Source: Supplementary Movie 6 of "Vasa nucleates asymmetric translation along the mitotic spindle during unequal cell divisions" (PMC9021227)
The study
The authors follow and manipulate Vasa, an RNA helicase known from earlier work to be enriched on the mitotic spindle, in live early embryos of the sea urchin Strongylocentrotus purpuratus, and ask how its distribution in dividing cells is set up.

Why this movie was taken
It is one of several photoconversion experiments following Vasa in different parts of the cell. The embryo was injected with Kaede-Vasa mRNA. Kaede is green until violet (405 nm) light irreversibly turns it red. Here a portion of cytoplasm was converted during M-phase. Green is unconverted Kaede-Vasa; magenta (called red in the legend) is converted Kaede-Vasa. The red circle labelled 1A is probably the converted region. The movie is a 2D projection; the first frame shows green only and the last magenta only. Scale bar 10 µm. The legend says images were taken every 1 min, but the printed clock reads 0 s in the first frame and about 27 s in the last, so the real timing is unsure.

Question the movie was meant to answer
How is the converted Kaede-Vasa distributed in the cell after conversion, and does that distribution change over time?

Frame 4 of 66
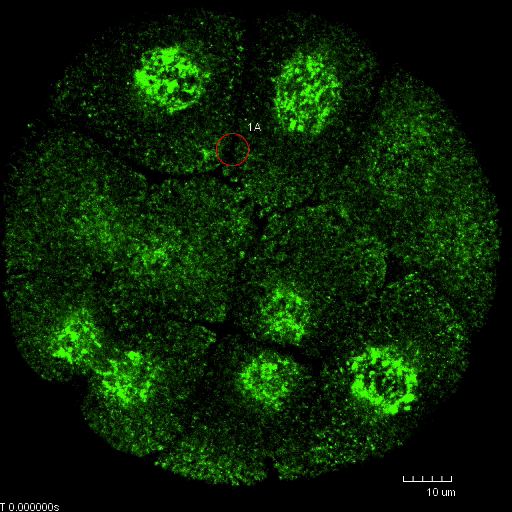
This is a cleavage-stage sea urchin embryo, a ball of large blastomeres that divide rapidly with little growth between divisions, relying largely on maternal stores. Its cells translate the injected mRNA into Kaede-Vasa, a tagged RNA helicase. Earlier work places Vasa on the mitotic spindle, where it is thought to support local mRNA translation. The experiment will mark a small cytoplasmic pool of the protein and ask whether it stays put, spreads, or joins the spindle. Because conversion is irreversible, marked molecules found elsewhere must have moved there.

At this moment, unconverted Kaede-Vasa is concentrated in one compact patch in each of several blastomeres, with a dimmer, finely speckled pool in the surrounding cytoplasm. The largest patches are about 14 µm across and coarsely meshed, and one is nearly a ring around a dim centre. These are probably spindle regions, with chromosomes excluding Vasa from the gaps, although perinuclear Vasa just before spindle assembly could look similar. Other cells show only diffuse Vasa, so they may be at another cycle stage or imaged in a different plane.

The circle, about 7 µm wide, lies in Vasa-poor cytoplasm beside the border between two blastomeres and may span both. Only unconverted protein is displayed, so this frame cannot show whether conversion has occurred.

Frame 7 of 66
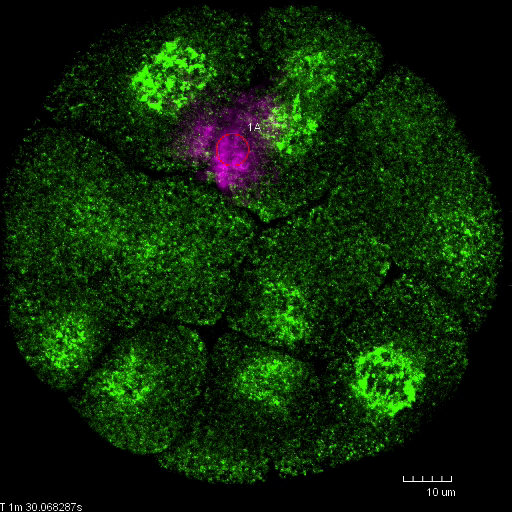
The blastomere on one side of the border enters anaphase within about 90 s. Its Vasa patch first lengthens, showing fine strands, then divides into two masses about 12 µm apart. This supports the spindle reading for that patch over a perinuclear one. The neighbour across the border keeps a single meshed patch, so the two are not in step. Elsewhere, a cleft sharpens between two Vasa-bearing cells, probably sisters finishing cytokinesis, and their patches become more diffuse.

Conversion marks a pool of Vasa on both sides of the border. By 27 s it spans about 30 µm. By 63 s it is brightest in the circle, where unconverted Vasa falls from about three quarters of the embryo's typical level to about 6%, so most of the conversion there happens in this step.

Most marked Vasa lies in the cytoplasm, but a faint share fills the outlines of both adjacent spindle regions from 27 s. In the neighbour's spindle it is three to four times as strong as in cytoplasm equally far from the circle, about the same enrichment as unconverted Vasa. Marked protein may already have exchanged onto the spindles, or stray violet light may have converted Vasa sitting there; it does not clearly build up over this interval.

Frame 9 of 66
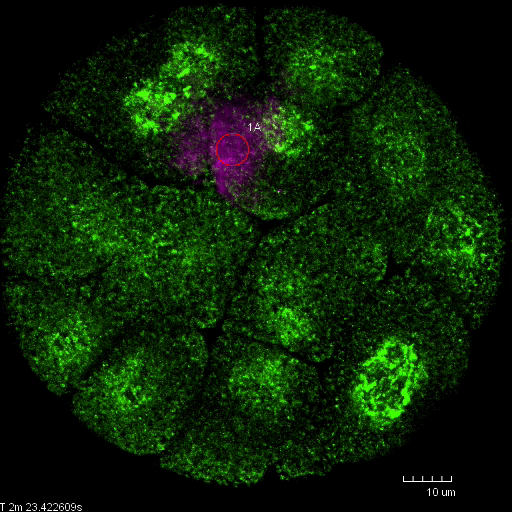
The neighbour across the border now enters anaphase, roughly a minute after the first blastomere: its meshed Vasa patch lengthens to about 26 µm, then pinches into two lobes that still touch. This extends the spindle reading to that patch too. The first blastomere has moved on to cytokinesis, with a cleft between its two Vasa masses, and Vasa in the daughter farther from the mark becomes more diffuse, probably as the spindle disassembles. A ring-like patch in another blastomere stretches along one axis, perhaps nearing anaphase.

Marked Vasa loses its bright core and becomes more even along the border, as expected if it diffuses, although bleaching could also dim it. Unconverted Vasa begins to return to the circle, which favours exchange with the surrounding cytoplasm. The pool's sharp edge along the border suggests that the plasma membranes keep the two cells' protein separate.

The faint marked signal on the neighbour's spindle falls to the level of cytoplasm equally far from the circle while unconverted Vasa stays concentrated there. The marked share therefore does not accumulate; it may be leaving or being diluted as anaphase proceeds, although dimming toward the detection limit could add to the loss.

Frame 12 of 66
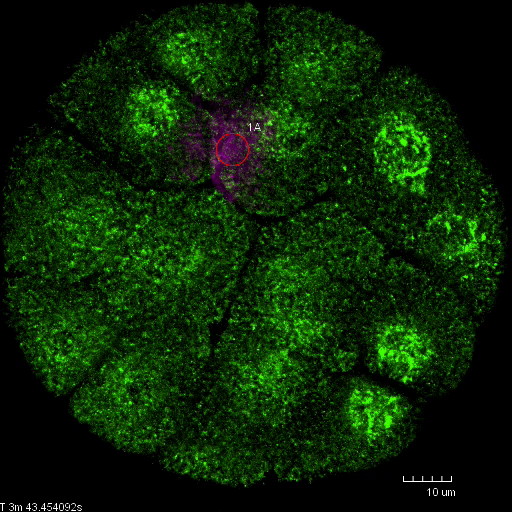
The blastomere with the ring-like Vasa patch passes from anaphase to furrowing in about 80 s. Its patch stretches, forms two lobes still joined along one edge by a bright strand, then separates into masses about 14 µm apart with a cleft between them. Vasa thus stays with both halves and enters both daughters. The hollow outline suggests that much of it lies around the spindle's edge, possibly with spindle-associated membranes, though no marker here tests that.

The neighbour across the border also furrows: its two lobes separate, a short Vasa bridge at the waist disappears, and Vasa in the first blastomere's near daughter disperses. Another blastomere gathers diffuse Vasa into a meshed ring about 12 µm wide, probably entering or progressing through M-phase, so Vasa's gathering and release track each cell's own cycle.

Marked Vasa dims on both sides of the border but keeps its sharp edge there and gains no clear focus on nearby Vasa masses. Unconverted Vasa meanwhile refills the circle from about a fifth to nearly half of the embryo's typical level. Bleaching of marked protein would not bring unconverted protein in, so Vasa is probably exchanging through the cytoplasm within minutes.

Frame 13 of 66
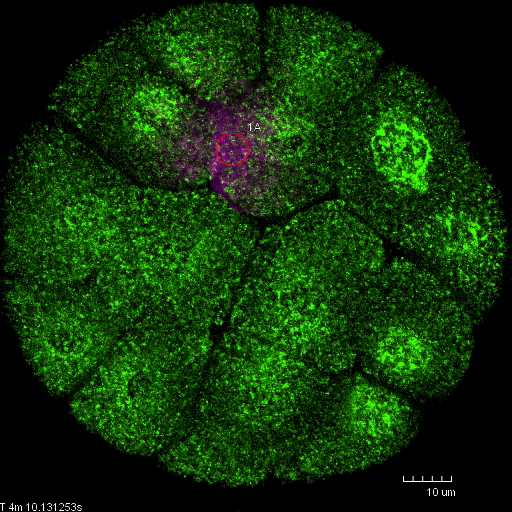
The newly separated sister cells are leaving mitosis, and Vasa is loosening from their former spindle regions. In the pair that just furrowed, the bright strands and lobes of each Vasa mass give way within 27 s to a finer, softer-edged patch, most clearly in the sister nearer the embryo's edge. This repeats the release seen after the earlier divisions. Meanwhile, the blastomere with the meshed ring keeps its Vasa gathered in a denser rim about 12 µm across, consistent with a cell still in M-phase.

Marked Vasa appears to reach a little farther into the cytoplasm on both sides of the border and to mingle more with unconverted protein. Diffusion could add to this, but it cannot brighten the pool. The total marked signal rises by about half in this one step, and cytoplasmic unconverted Vasa brightens by about 40% across the embryo, including in cells not visibly dividing. A focus or detection change is therefore the likelier reason that the outer fringe becomes visible, rather than new synthesis or sudden spread. Marked Vasa still forms no focus on the adjacent Vasa masses and remains largely absent from the blastomeres beyond the deep clefts.

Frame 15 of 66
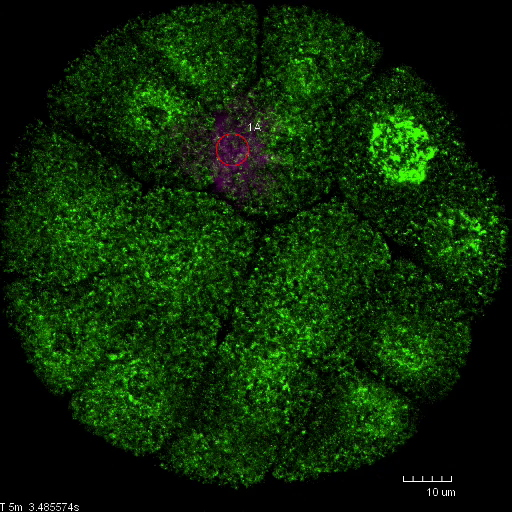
The blastomere with the meshed ring draws more Vasa into its spindle region over 53 s: the rim thickens and its interior fills, leaving a dense, coarse meshwork about 14 µm across with no sign of separation. It is probably passing from early M-phase toward metaphase. Spindle assembly after nuclear-envelope breakdown would open the interior to Vasa, while chromosomes could account for remaining gaps, though neither is labelled.

Cells that divided earlier move the other way. The latest sister pair keeps dispersing its Vasa, while some older daughters now show a small dark centre within a soft halo of Vasa, most clearly beside the marked border. These are probably re-forming nuclei that exclude Vasa.

Marked Vasa ends dimmer, especially in its outer fringe, with no focus around these centres. Diffusive dilution and bleaching both fit; the brief brightening midway included background outside the embryo, so detection probably contributed.

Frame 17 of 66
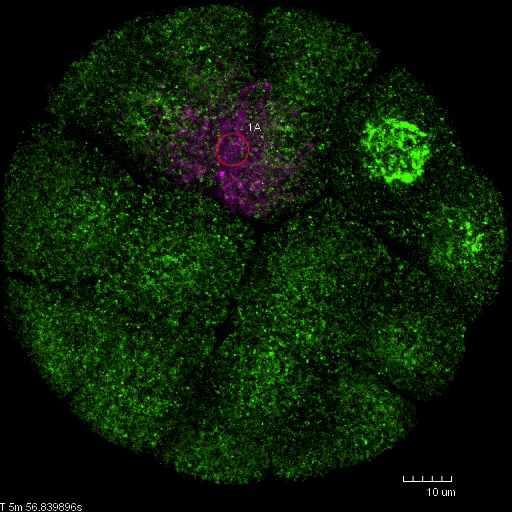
The blastomere with the meshed ring stays in M-phase, holding Vasa in an undivided spindle region about 14 µm across. Its interior opens into a looser mesh with a strong rim, so the filling noted earlier may have reflected the plane imaged and is weak evidence for progress to metaphase. In most post-mitotic cells Vasa stays diffuse, although a cell at the embryo's edge keeps a small bright cluster. The dark centre beside the marked border, probably a re-forming nucleus, remains but its Vasa halo dims.

Marked Vasa changes little at first, then within 27 s becomes brighter and coarsely speckled, and its visible spread grows from about 25 to 30 µm across the two adjoining cells. Diffusion from a fixed pool would spread the protein but not brighten it. Renewed conversion is unlikely: it would brighten the circle most and consume unconverted Vasa there, yet the circle barely brightens and the new signal lies mainly around it. Unconverted Vasa dims embryo-wide at the same moment, so a different focal plane or detection setting probably reveals more of a pool that has also become more even. Marked Vasa still stops at the deep clefts, consistent with membranes confining it, and forms no spindle-like focus.

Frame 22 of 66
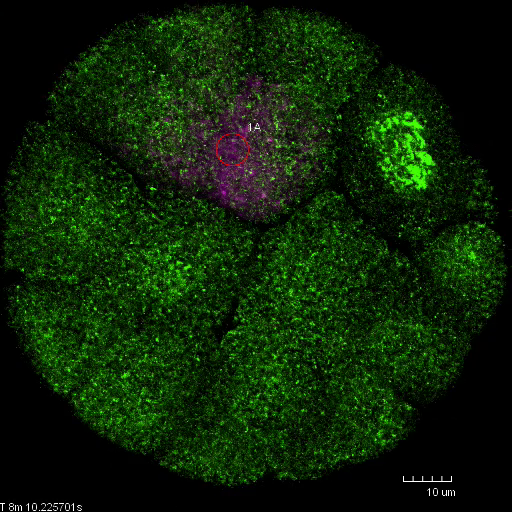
The last blastomere in M-phase reshapes its spindle region, probably moving from metaphase toward anaphase. Its Vasa mesh stays round for about 50 s, then narrows and lengthens into an oval about 12 by 19 µm, with gaps running along the long axis. Aligned chromosomes or microtubule bundles excluding Vasa could produce those gaps, though neither is labelled. The mass has not split, so separation is not yet evident.

The cell at the embryo's edge appears to finish cytokinesis. Its Vasa cluster draws briefly into a thin streak pointing to its boundary, shrinks to a spot and disperses, while the cell rounds up behind a sharper cleft. The streak may be a spindle-midzone remnant.

Marked Vasa dims and then recovers within about 80 s. Diffusion or bleaching would not reverse like this, and unconverted Vasa in the circle does not drop as renewed conversion would require, so focus or detection changes are the likeliest cause. The pool ends more evenly mixed with unconverted Vasa, still confined by the deep clefts and without a focus. The two cells holding it show no spindle, so these frames cannot test recruitment.

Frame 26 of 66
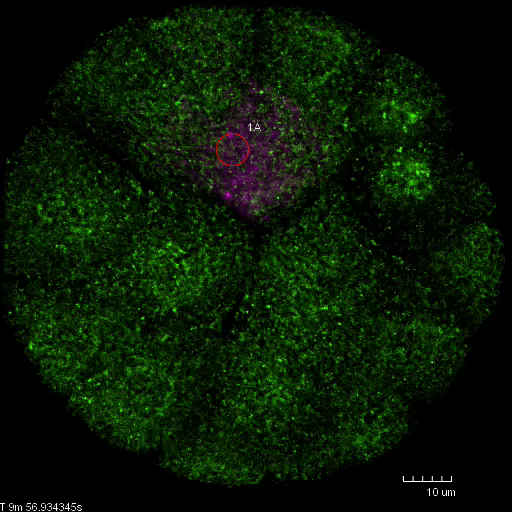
The last blastomere in M-phase completes anaphase and begins cytokinesis within about 107 s, confirming the anaphase suggested by its oval Vasa mass. The mass first elongates into lengthwise strands, as if Vasa follows microtubule bundles or their associated membranes. It then narrows at the middle into two lobes while the cell surface indents beside that waist. A thin Vasa bridge briefly spans the cleft, probably along the compressed spindle midzone, before the masses separate, their centres about 12 µm apart. One daughter's mass stays brighter, but a tilted division could explain this as well as unequal inheritance. Both masses end dimmer and looser, probably as Vasa is released, though the final view is softer embryo-wide.

Older daughters keep soft Vasa halos, perhaps around re-forming nuclei. Marked Vasa fluctuates without a sustained spread or new focus, and it ends most visible near the junction of the deep clefts. The dividing cell contains no evident marked pool, so its spindle cannot test recruitment.

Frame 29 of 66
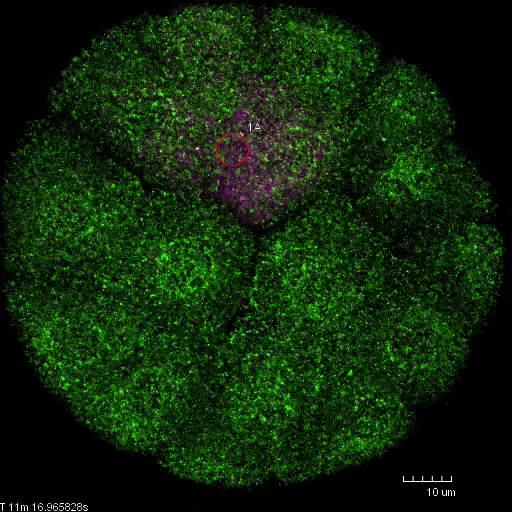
All the blastomeres in view now look post-mitotic, and the last pair to divide is releasing Vasa from its former spindle regions. Within about 80 s the daughter nearer the embryo's edge disperses its mass almost completely, while its sister keeps a looser, dimmer cloud. The surrounding cytoplasm brightens meanwhile, but so does Vasa throughout the embryo, so detection probably contributes.

Older daughters show thin Vasa arcs or rings about 11 µm across, one beside the marked border and a nearly complete one in a cell across the embryo. These are probably the rims of re-formed nuclei, with Vasa outside or along the envelope, although no nuclear marker confirms it.

Marked Vasa brightens in the combined view, nearly vanishes, then returns in the same two cells. Such rapid recovery again favours focus or detection changes over loss of protein. It ends speckled and mixed with unconverted Vasa, without a distinct focus at the nuclear rim and still largely stopped by the deep clefts.

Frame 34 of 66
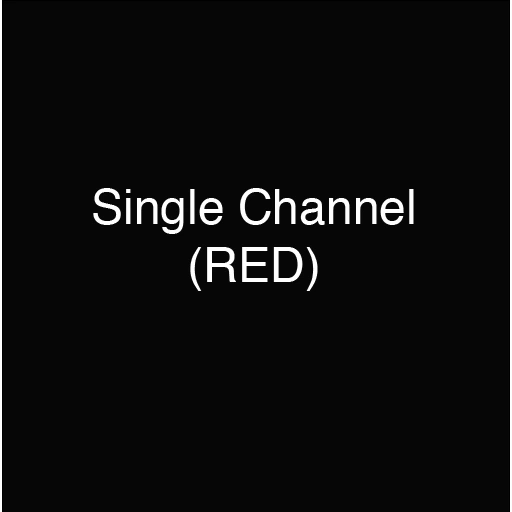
The embryo stays between divisions for the last 107 s of the combined view, to about 13 min: no blastomere gathers Vasa into a new spindle region or furrows. Unconverted Vasa remains spread through the cytoplasm, with soft clouds where the last spindles were. In the more strongly marked cell, a bright Vasa arc appears and then looks like a loose ring, which strengthens the reading of a re-formed nucleus with Vasa gathered around it.

Marked Vasa stays in the same two adjoining cells and is densest between that ring and the junction of the deep clefts, not on the ring itself. The marked protein therefore mixes through its own cytoplasm but still does not cross to neighbours, probably because plasma membranes block it. It brightens once, but a faint rise in cells beyond the clefts points to detection.

The embryo now gives way to a title card; what follows is probably the same period replayed with converted Vasa alone, not a later stage.

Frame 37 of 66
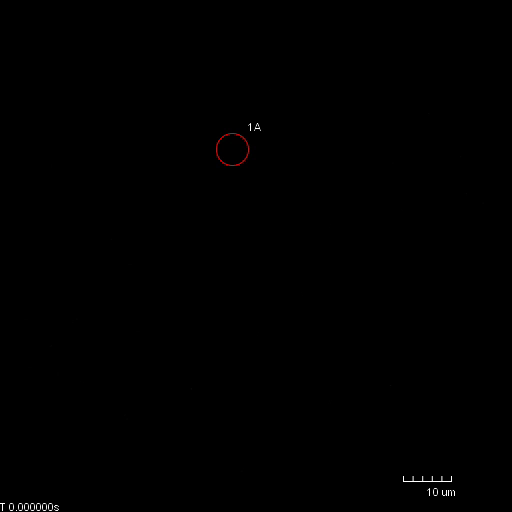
Before conversion, the embryo contains no detectable marked Vasa. The clock is back at 0 s, confirming that this is a replay of the same period with converted Kaede-Vasa alone. The blastomeres are dark both inside the circle and across the surrounding cytoplasm and spindle regions, where unconverted Vasa was plentiful at this same moment. Even strong brightening brings out only scattered noise, with no cell outline or spindle shape.

This settles what the first combined view could not: at 0 s conversion either had not happened or was too weak to detect. If detection settings matched those used later, yolk autofluorescence, spontaneous conversion and bleed-through from unconverted protein were all negligible at the start. The pool seen at 27 s, already about 30 µm wide, would then have been made and spread within that first interval, by diffusion, stray violet light or both. The empty start also gives a baseline for judging signal on spindles: the bright unconverted Vasa on the two adjacent spindles adds nothing to this channel, so faint marked signal there after conversion is unlikely to be bleed-through.

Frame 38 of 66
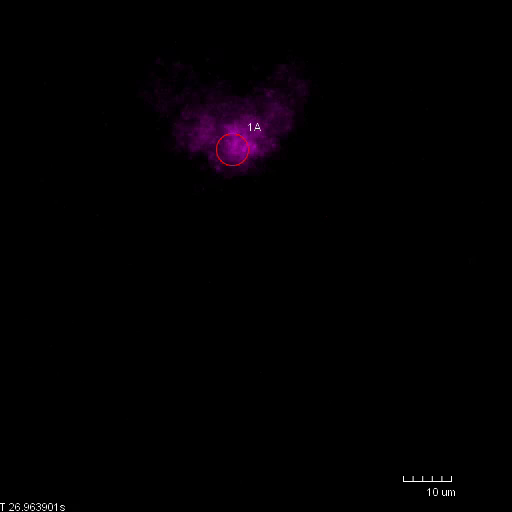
Within the first 27 s, violet light creates a pool of marked Vasa that already reaches two mitotic spindles. The pool is brightest inside the circle and just beside it, supporting the circle as the conversion site, and spans about 30 µm. Its two faint wings are not simply cytoplasm: each overlaps the spindle region of one adjoining cell. In the cell that is still to enter anaphase, the wing fills the rounded spindle outline and is about three times as strong as in cytoplasm equally far from the circle, nearly matching the enrichment of unconverted Vasa there.

The marked pool is lopsided. It extends about 20 µm toward the spindles but only about 5 µm the other way, and blastomeres across the nearby cleft show almost none despite ample unconverted Vasa. Stray light alone should leave a more even halo, so this favours rapid movement inside cells bounded by membranes and exchange onto the spindles. Membranes are not the whole explanation, because part of one marked cell's own cytoplasm is also still empty on that side. Stray or out-of-focus light converting the dense spindle Vasa in place remains possible, so this shows marked Vasa at the spindles but does not prove recruitment.

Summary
Each blastomere gathers Kaede-Vasa onto its mitotic spindle region, splits it between the daughters at anaphase, then releases it into the cytoplasm. The cells do this at different times. One cell beside the converted region enters anaphase by about 90 s and its neighbour about a minute later. A third is furrowing by about 3 min 45 s, an edge cell finishes cytokinesis near 7 min, and the last divides between about 8 and 10 min. By 11 min all visible cells look post-mitotic, and some keep Vasa halos or arcs, probably around re-formed nuclei.

Conversion at the border of two cells marks Vasa between 0 and 63 s. The pool spans about 30 µm at 27 s and faintly overlaps both adjacent spindles. It then becomes more even and mixes with unconverted Vasa, staying in the same two cells until about 13 min, bounded by the deep clefts, where plasma membranes probably stop it. After a title card the whole period replays with converted protein alone. The clock advances about 27 s per frame, not 1 min, with one 36 s step during which the circle is almost fully converted.

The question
The movie answers this largely: most converted Vasa is cytoplasmic and mobile. Frame 37 shows none before conversion. Unconverted Vasa in the circle falls to about 6% of the embryo's typical level at 63 s (frame 6) and returns near its starting ratio by about 5–6 min (frames 15–18), while the marked core fades and the central share of the pool falls (frames 38–53). This is the pattern of exchange, which bleaching alone would not give. By frames 17, 29 and 33 the protein is speckled through the local cytoplasm, confined by the clefts, without a perinuclear focus.

A small share lies on the spindles early. At 27–90 s (frames 38–40) the neighbour's spindle carries three to four times the marked signal of cytoplasm equally far from the circle, like unconverted Vasa. The difference is gone by about 2 min, as the cell enters anaphase. Rapid exchange onto the spindle fits, but stray light is not excluded: in the companion S-phase movie, the near side of a spindle in an apparently separate cell also shows faint marked signal soon after conversion. That movie also shows cytoplasmic marked Vasa entering a spindle that forms several minutes later. No new spindle forms in the marked cells here, so later recruitment is untested. Fluctuating focus or detection and projection prevent a reliable diffusion rate.

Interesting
1. Neighbouring blastomeres enter anaphase minutes apart. This could reflect lineage or local cell-cycle timing, or stress from injection or light. The asynchrony is clear; its cause is not. Imaging histone and tubulin markers in unilluminated, lineage-traced embryos would test it.

2. Vasa forms hollow, meshed patches in M-phase (frames 4, 12 and 17) and later faint arcs about 11 µm across around probable nuclei (frames 28, 31 and 33). Part of it may follow endoplasmic reticulum or other membranes around spindle and nucleus. The patterns are fairly clear, the membrane link speculative. Co-imaging ER, tubulin and DNA, then perturbing microtubules or ER, would separate these possibilities.

3. A thin Vasa bridge briefly spans two cleavage clefts (frames 10 and 25), and a streak appears in an edge cell (frame 19). Vasa may persist on the midzone, perhaps with local mRNAs, or simply be squeezed by the furrow. I have low confidence in a specific role. Comparing Kaede alone with midzone and nascent-translation markers would help.

